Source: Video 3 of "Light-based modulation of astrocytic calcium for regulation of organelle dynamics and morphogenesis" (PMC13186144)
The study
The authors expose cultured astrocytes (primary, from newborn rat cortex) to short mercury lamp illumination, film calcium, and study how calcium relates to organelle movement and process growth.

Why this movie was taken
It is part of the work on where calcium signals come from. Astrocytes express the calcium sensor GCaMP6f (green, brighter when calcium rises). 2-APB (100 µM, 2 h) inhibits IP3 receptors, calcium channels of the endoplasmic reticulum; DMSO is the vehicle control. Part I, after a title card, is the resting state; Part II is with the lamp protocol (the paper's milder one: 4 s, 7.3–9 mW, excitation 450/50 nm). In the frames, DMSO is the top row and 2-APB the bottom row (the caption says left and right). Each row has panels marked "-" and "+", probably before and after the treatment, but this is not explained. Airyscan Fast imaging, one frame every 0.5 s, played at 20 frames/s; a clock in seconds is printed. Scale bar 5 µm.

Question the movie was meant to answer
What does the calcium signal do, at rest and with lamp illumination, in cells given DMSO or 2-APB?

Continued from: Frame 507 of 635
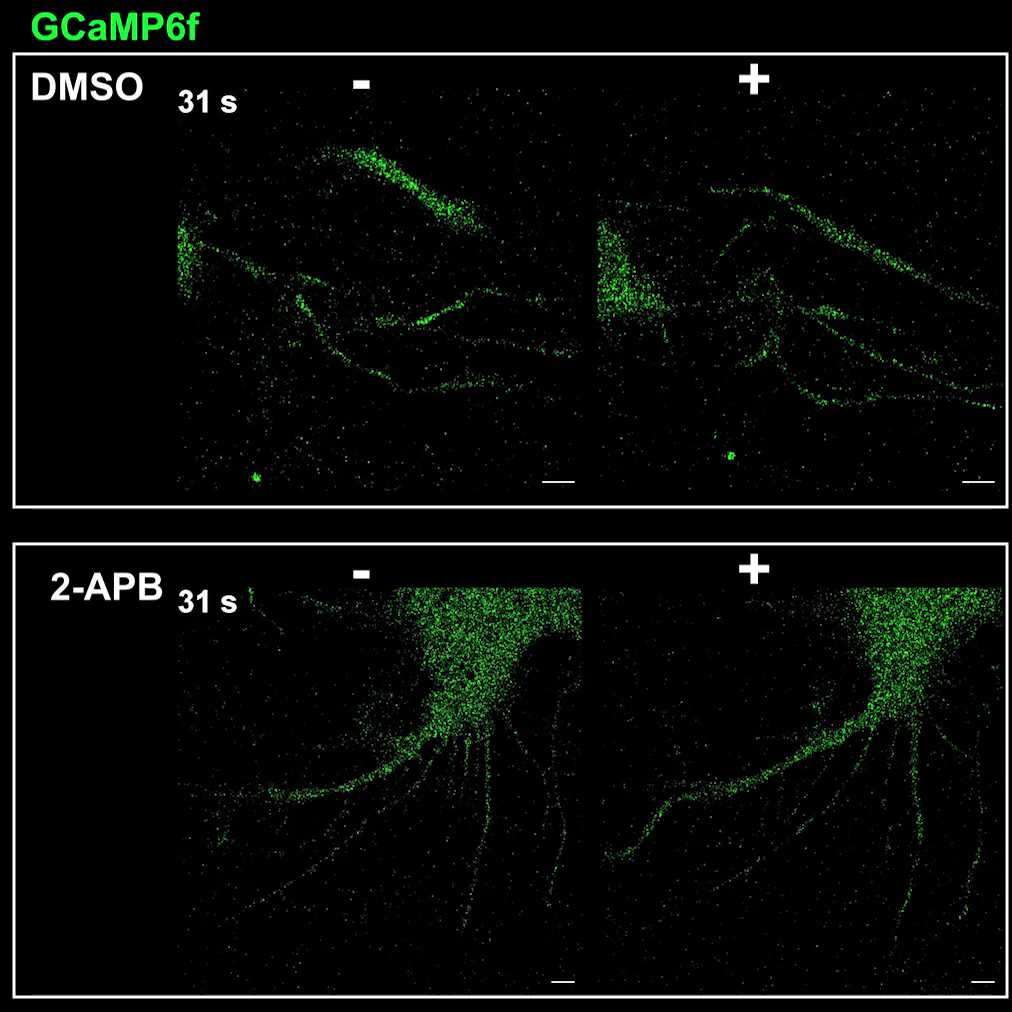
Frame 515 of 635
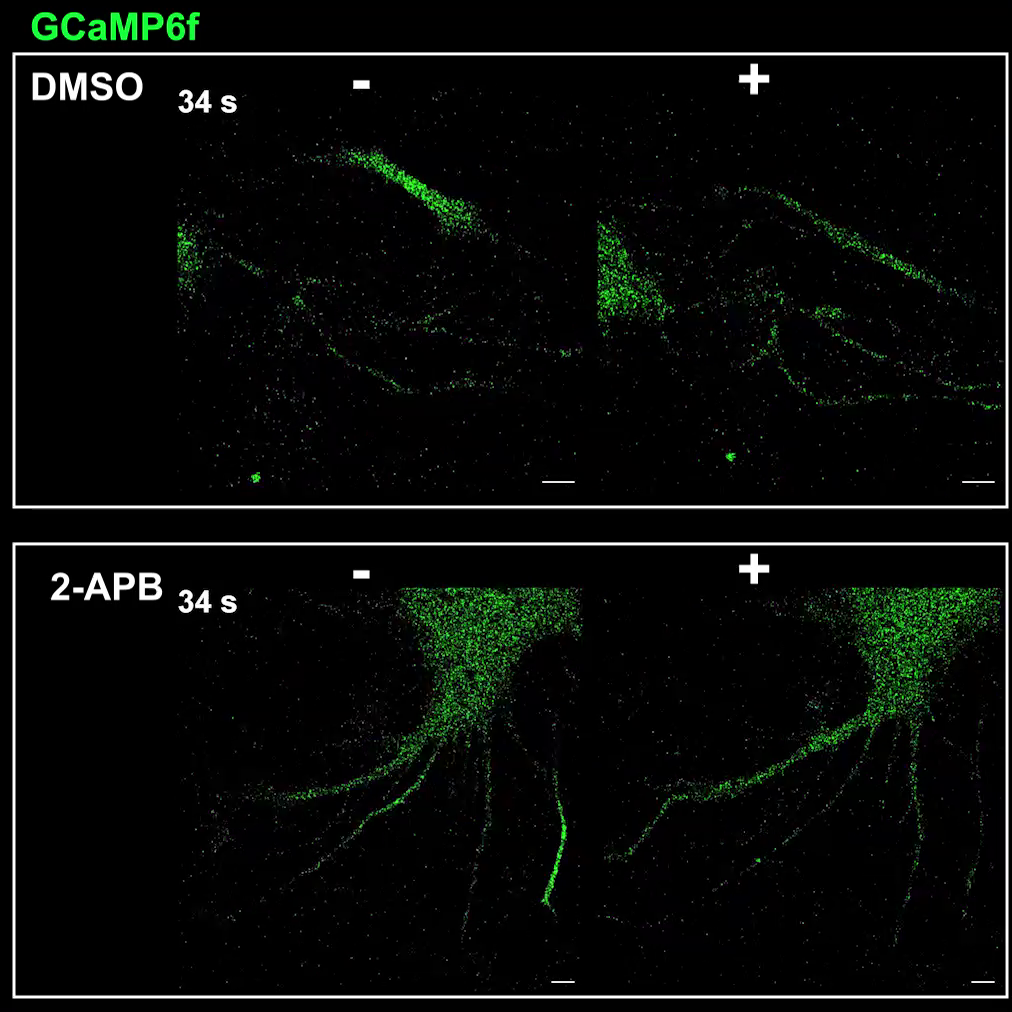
The 2-APB-field cell in "-" now fires in two slender processes at once. The outer part of one glows weakly at 32 s, dims within about a second, brightens near its tip at 33 s and is strongly lit, six- to sevenfold, by 34 s, with the rise covering 25-30 µm. The weak first rise may be a puff that failed to spread, and the later one a release or entry that recruited neighbouring sites. The second process, on the other side of the body, lights over about 20 µm in the same image, strongest in its middle and only weakly at its base, so it was probably not fed from the body. The body itself does not brighten, so each process probably responds locally, although a shared trigger such as IP3 could explain the timing.

In 2-APB "+", the apparent counterparts of both processes stay near baseline apart from the persistent pinpoint. This within-cell contrast favours block by the drug.

In DMSO "-", the middle fine process clears within 1-2 s, while the thick one dims partly and rises again by 34 s. DMSO "+" is nearly quiet, except that the far end of its lower process begins to brighten at 34 s.

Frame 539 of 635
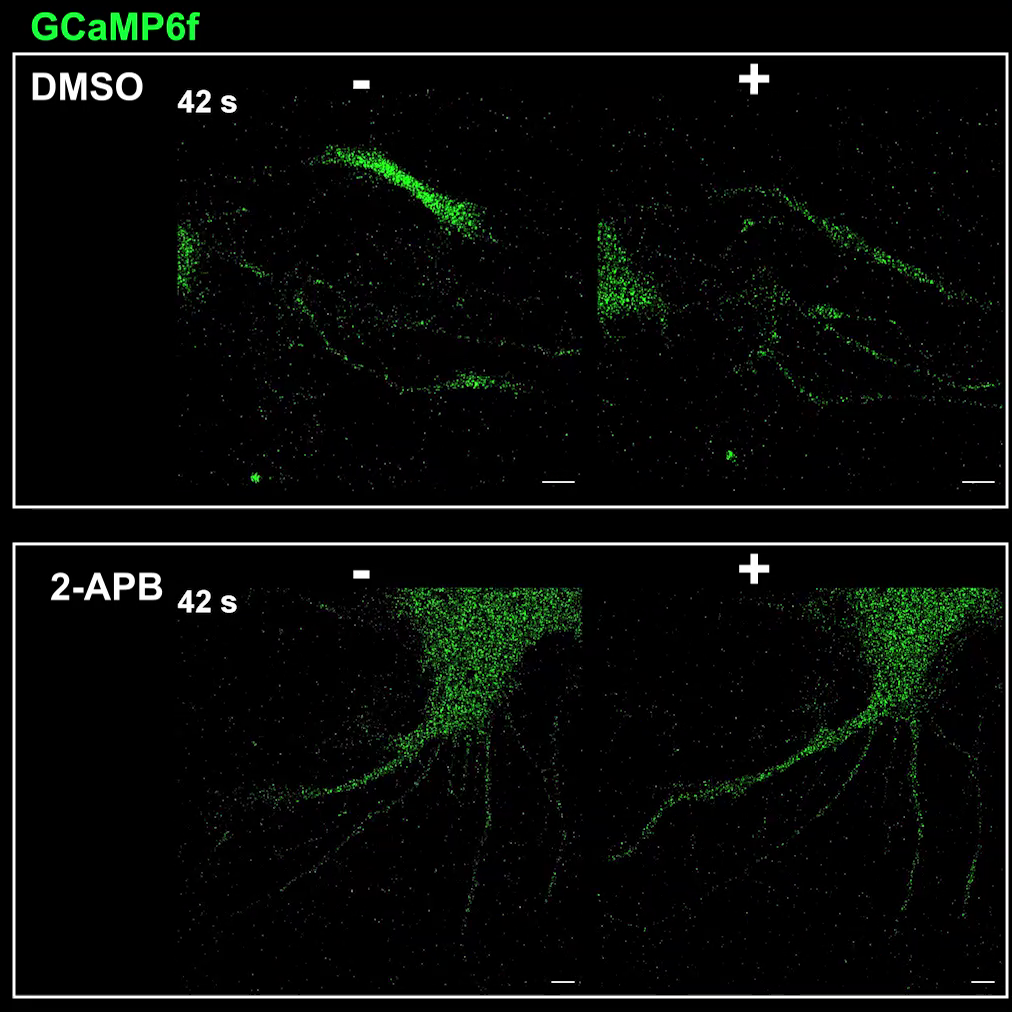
The DMSO cells fire in both panels while the 2-APB-field cell clears. In DMSO "-", the thick upper process peaks around 35 s, dims along its whole shaft by 38 s, stays low to about 40 s and is strongly lit again at 42 s. A roughly 7 µm swelling on the lower fine process brightens at the same time, while the cell-body edge does not. This third pairing of separate processes, after 12 and 31 s, makes a shared trigger more plausible than chance.

In DMSO "+", the far end of the lower process lights at about 35 s, and by 36 s some 25 µm toward the bend is three- to fivefold brighter, clearing by 38 s. Cells given vehicle can therefore still send a rise along a process, moving inward here at roughly 15 µm/s.

In 2-APB "-", the left slender process has largely cleared by 36 s and the right one by 38 s, consistent with channel closure followed by pumping. A thin branch beside the right one flashes at 35 s, and another far from the body at 37 s.

In 2-APB "+", the outer part of one fine process about doubles in a single image near 41 s. It is close to noise, but cautions against calling the block complete.

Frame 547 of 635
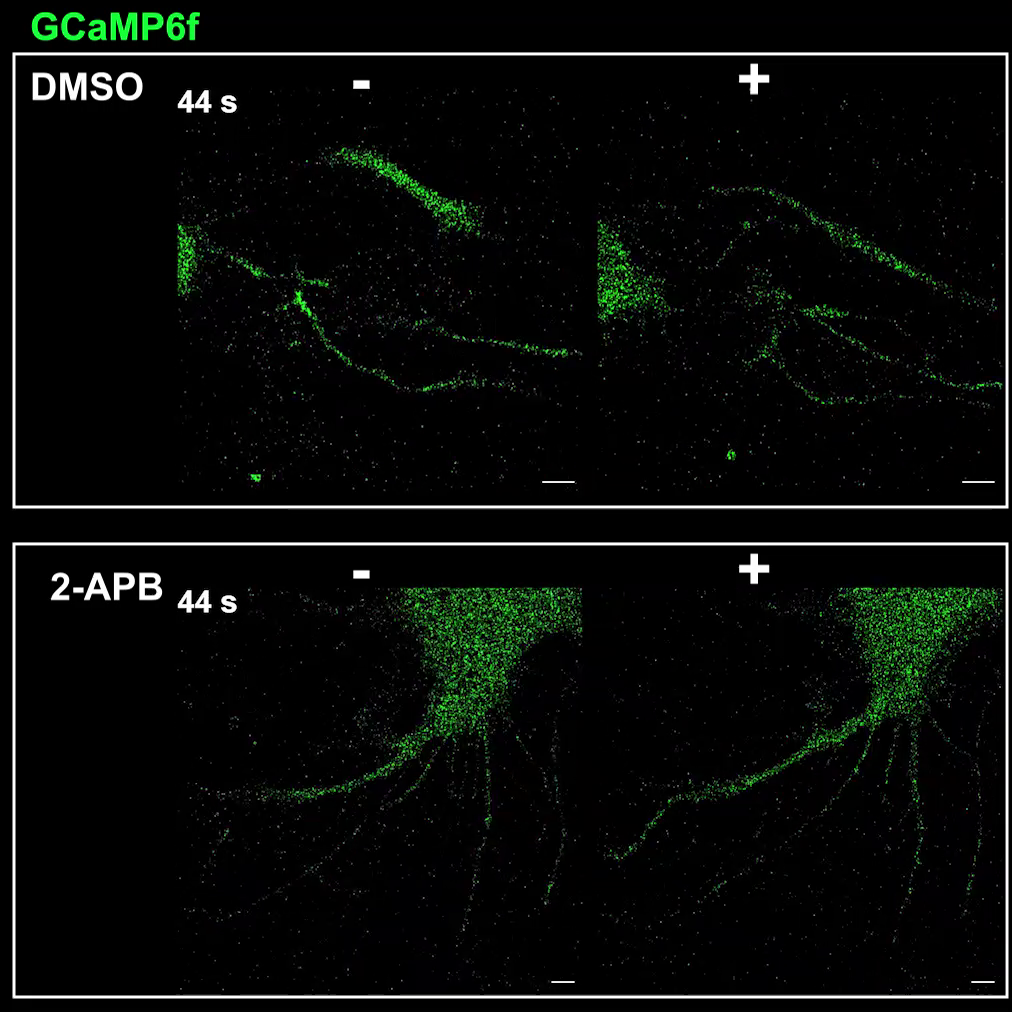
The DMSO "-" astrocyte passes calcium activity toward the bend along its lower fine process while the thick upper process clears. The swelling is brightest at 42 s and soon falls. The shaft between swelling and bend becomes more continuous by 44 s, and the bend is the brightest part by the end, threefold above baseline, with the short branch and the process leading to the body also lit. This covers about 30 µm in 2-3 s, the same inward order and a similar speed as at 22-23 s, so release sites may be recruiting one another. Clusters firing in turn could look the same.

The body edge rises too, by 40-50% from 43 s. It starts before the bend lights, so the body is probably not simply receiving this signal. It may release calcium of its own, or answer the same trigger.

The middle fine process flares at its far end at 43 s, weakens, then brightens over nearly 20 µm at 44-45 s. The thick process stays bright to about 43 s, then dims along its whole length, as pumping would produce.

The other panels show no clear event.

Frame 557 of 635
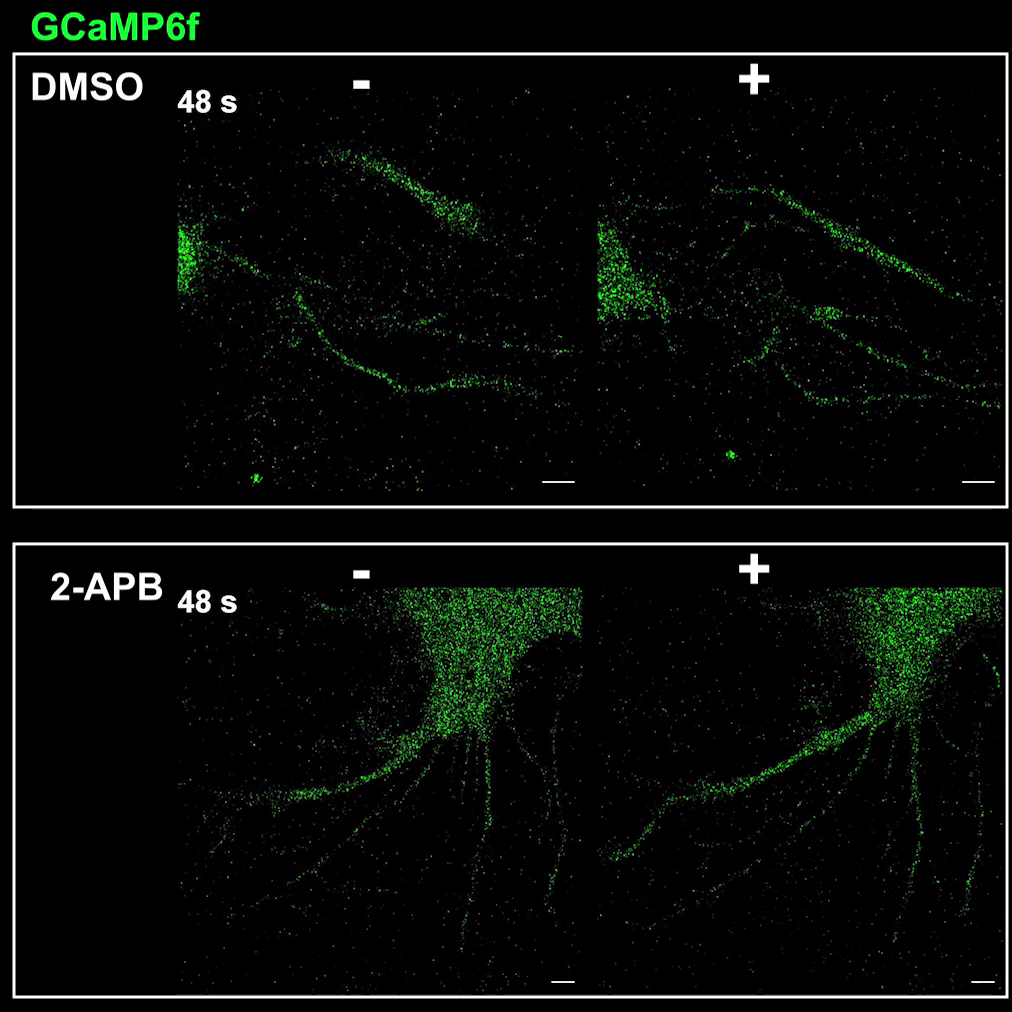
The DMSO "-" astrocyte largely clears its burst by 45-46 s, then sends calcium toward the bend along the same lower fine process again. The shaft brightens first near its middle, more than twofold between 46 and 47 s, while the bend is still dim; by 47 s the signal reaches the bend and short branch, and by 48 s the bend is fading. This repeats the inward order of the earlier bursts, covering roughly 15-20 µm in about 1 s. It strengthens the case for release sites recruiting one another, and suggests that they recover within a few seconds.

The body edge meanwhile climbs to almost twice its baseline and stays there to 48 s. Because it reaches that level by 46 s, before this rise gets to the bend, the body is probably releasing calcium itself or still integrating the previous burst. The thick process has returned to baseline by about 45 s, and the middle one fades.

In 2-APB "+", a short stretch beside the large body lights up at 48 s, apparently the edge site that fired at rest. That source may therefore be lamp-independent and resistant to the drug, or belong to another cell. DMSO "+" and 2-APB "-" show no clear event.

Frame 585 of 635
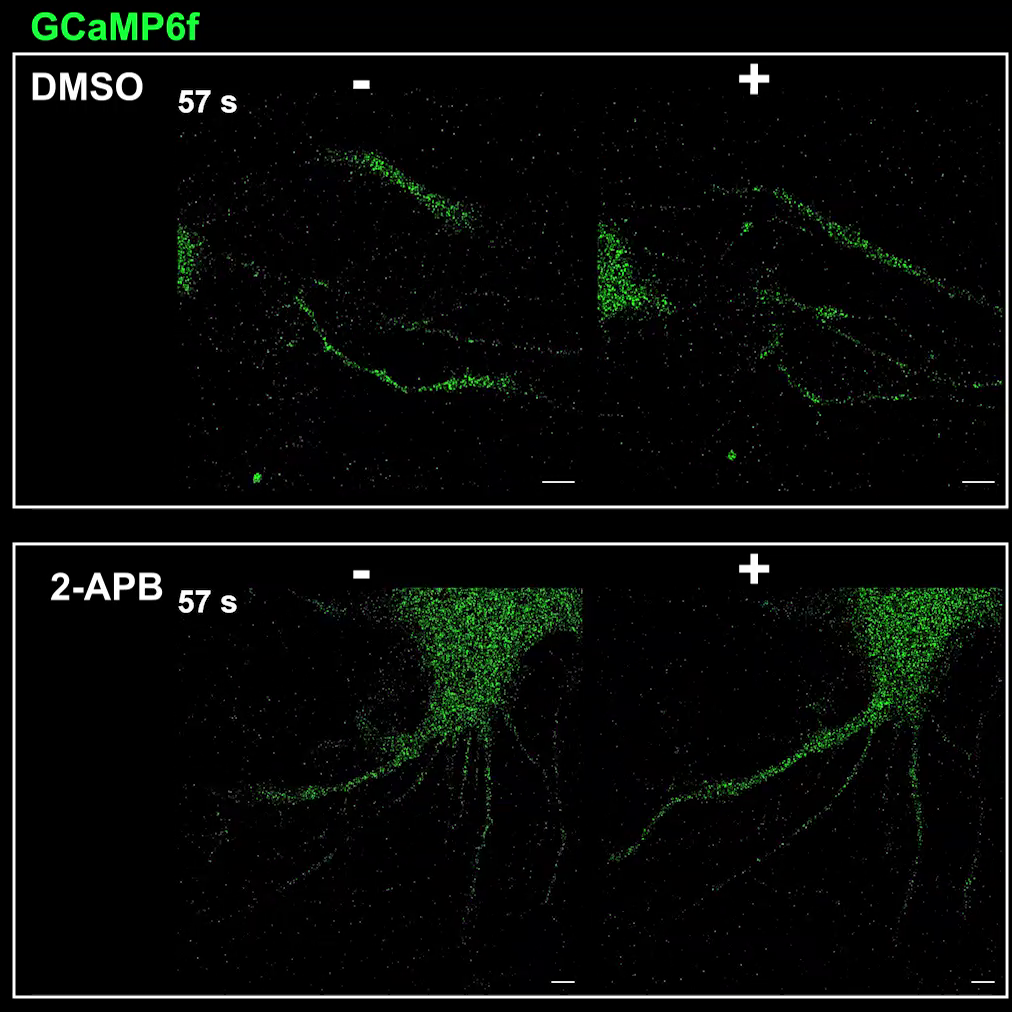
The astrocytes fire long calcium rises in three of the four panels, and two of them spread toward the body. In 2-APB "-", the straight central process lights first in its middle, about sixfold by 49 s. Over the next second or so more than 40 µm is lit, the base next to the body brightening last, near 50 s, and it clears by 52-53 s while the body stays steady. In DMSO "+", the lower process lights first in its middle stretch at 51 s and reaches the bend by 52 s, with about 30 µm lit and near baseline again by 54-55 s. This is the longest-lasting rise yet in vehicle-treated "+", so "+" alone does not abolish the response. Starting in the process and moving inward suits release sites recruiting one another from a distal trigger.

In 2-APB "+", the counterpart of the central process shows no such rise, which supports block of release, entry or both. Its edge site fades by about 49 s and flickers again, more weakly, at 51 s.

The DMSO "-" lower process rests until 55 s, then lights from swelling nearly to the bend at 56 s, strongest in the swelling, and is fading there by 57 s. About 8 s after its last burst, its channels and stores have probably recovered.

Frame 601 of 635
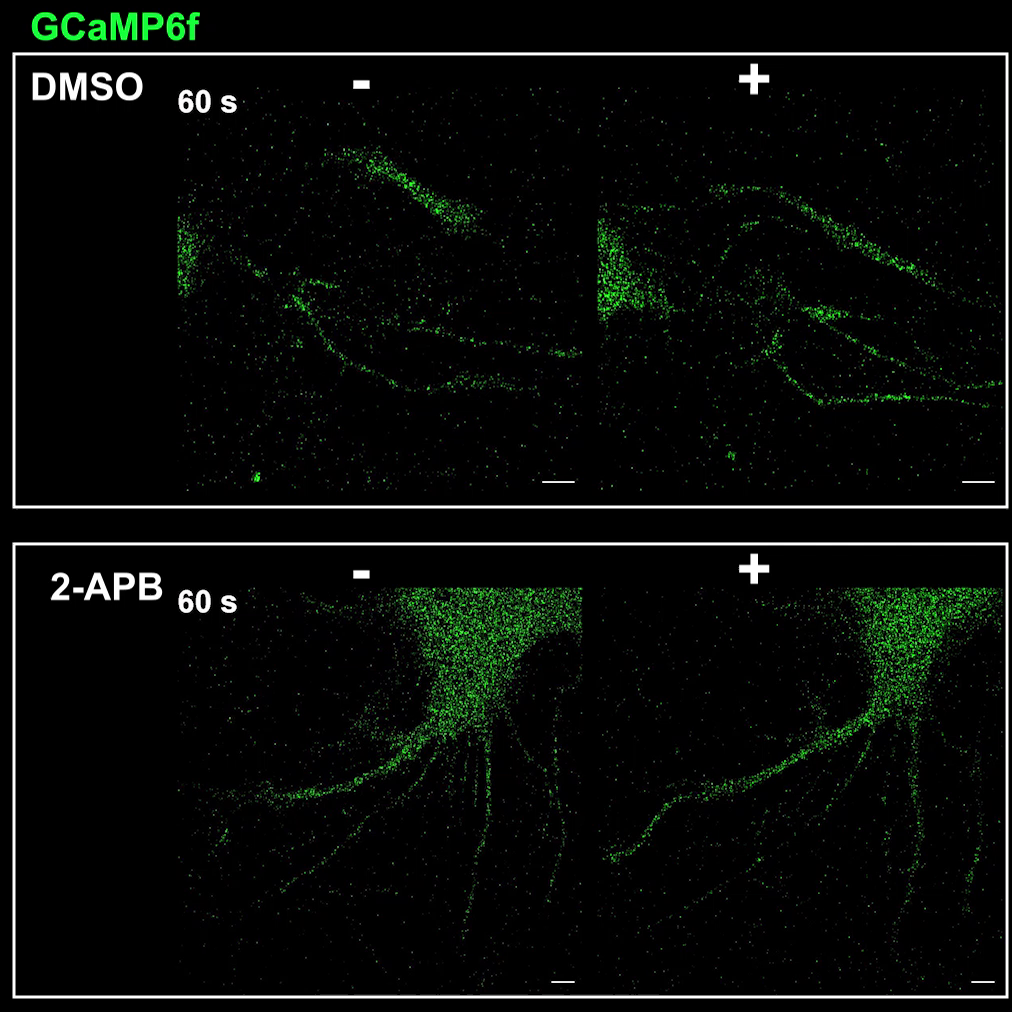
The DMSO astrocytes fire until the recording ends. In "-", the lower fine process is still lit from swelling toward the bend at 57 s; by 58 s the swelling has largely cleared while the bend, dim at 56 s, is still rising, and by 60 s the signal is mostly gone. The bend peaking about 2 s after the swelling is the same inward order as in the earlier bursts. In "+", the swelling that fired at 4-5 s flares again at 59 s and fades by 60 s, suggesting a fixed cluster of channels that can be reused. At 60 s about 15 µm of the lower process there is two- to threefold brighter while the rest of it is not, probably a new rise whose decay was not recorded.

2-APB "+" adds no event. Over the minute its only clear transients came from the edge site, at 48 s and weakly at 51 s, which also fired at rest, while 2-APB "-" fired repeatedly. With "+" very probably after treatment, this supports strong but perhaps incomplete suppression, with two cautions: DMSO "+" was also quieter than "-", and 2-APB blocks membrane entry too.

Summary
Astrocytes hold cytosolic calcium low by pumping it into the endoplasmic reticulum and out of the cell. From other work, IP3 receptors release it and neighbouring sites can recruit one another. Through the resting minute cell bodies stayed at baseline, but fine processes fired sparse local transients in every panel: the largest along about 30 µm of a DMSO "+" process at 14 s, others in DMSO "-" at 13 s, in 2-APB "-" at 0, 42-43 and 47 s, and at one edge site in 2-APB "+" near 5, 19 and 23 s.

With the lamp protocol, fine processes fired far more often. The DMSO "-" thick process rose near 1, 6, 12, 31, 35 and 42-43 s, and its lower process lit along almost 40 µm at 23 s; its body edge about doubled at 26 and 46-49 s. In 2-APB "-", slender processes fired at 2-8, 16-18, 30, 34 and 49-50 s without the body. DMSO "+" fired less, but lit about 25 µm at 36 s, 30 µm at 52 s and a swelling at 5 and 59 s. 2-APB "+" gave only the edge site, at 48 and 51 s. Most rises cleared within 1-3 s, probably by channel closure, pumping and diffusion.

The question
The movie answers largely. At rest (frames 131-319), activity is sparse in both conditions and some persists with 2-APB, so no drug effect can be judged there. With the lamp (frames 413-601), rises counted in one way go from about 3 to 30 in DMSO "-", 5 to 14 in DMSO "+" and 7 to 17 in 2-APB "-", but stay at about 4 in 2-APB "+", where the lit area over time also does not grow. The same cell's processes fire in "-" and their counterparts stay quiet in "+" (frames 515 and 561). The paper's matching movie is captioned before and after treatment, so "+" is very probably after. 2-APB therefore suppresses the lamp response more clearly than resting events. This fits IP3 receptor release, and in the paper's knockout movie astrocytes lacking IP3 receptors hardly respond to the lamp. Limits remain: DMSO "+" is also quieter than "-", 2-APB also affects store-operated entry, SERCA and TRP channels [PMC7767506], and few cells are shown.

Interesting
Long rises start away from the body and move inward: the DMSO "-" lower process at 22-23, 42-44, 46-47 and 56-59 s, the 2-APB "-" central process at 49-50 s and the DMSO "+" lower process at 35-36 and 51-52 s, at roughly 10-20 µm/s. Distal sites may recruit proximal ones, as in astrocytes in vivo, where signals can travel from distal processes to the soma [PMC11089000]. Confidence is moderate, since sites firing in turn look similar. Faster line scans and illumination of only the process tip would test it.

Separate DMSO "-" processes rise together near 12, 31 and 42 s, when the body edge does not clearly join. At 43-46 s the body edge rises before the signal reaches the bend. They may share a trigger, such as IP3 or extracellular ATP, if they belong to one cell. Confidence is moderate for the timing, low for the cause. An IP3 or ATP sensor, and apyrase, would test this.

In 2-APB "+", about the same edge site fires both at rest and with the lamp. It may be a drug-resistant source, a channel 2-APB activates, a neighbouring cell or focus drift. Confidence is moderate that it recurs, low for the cause. Calcium-free medium, IP3 receptor knockout cells and a calcium-insensitive membrane marker would separate these.

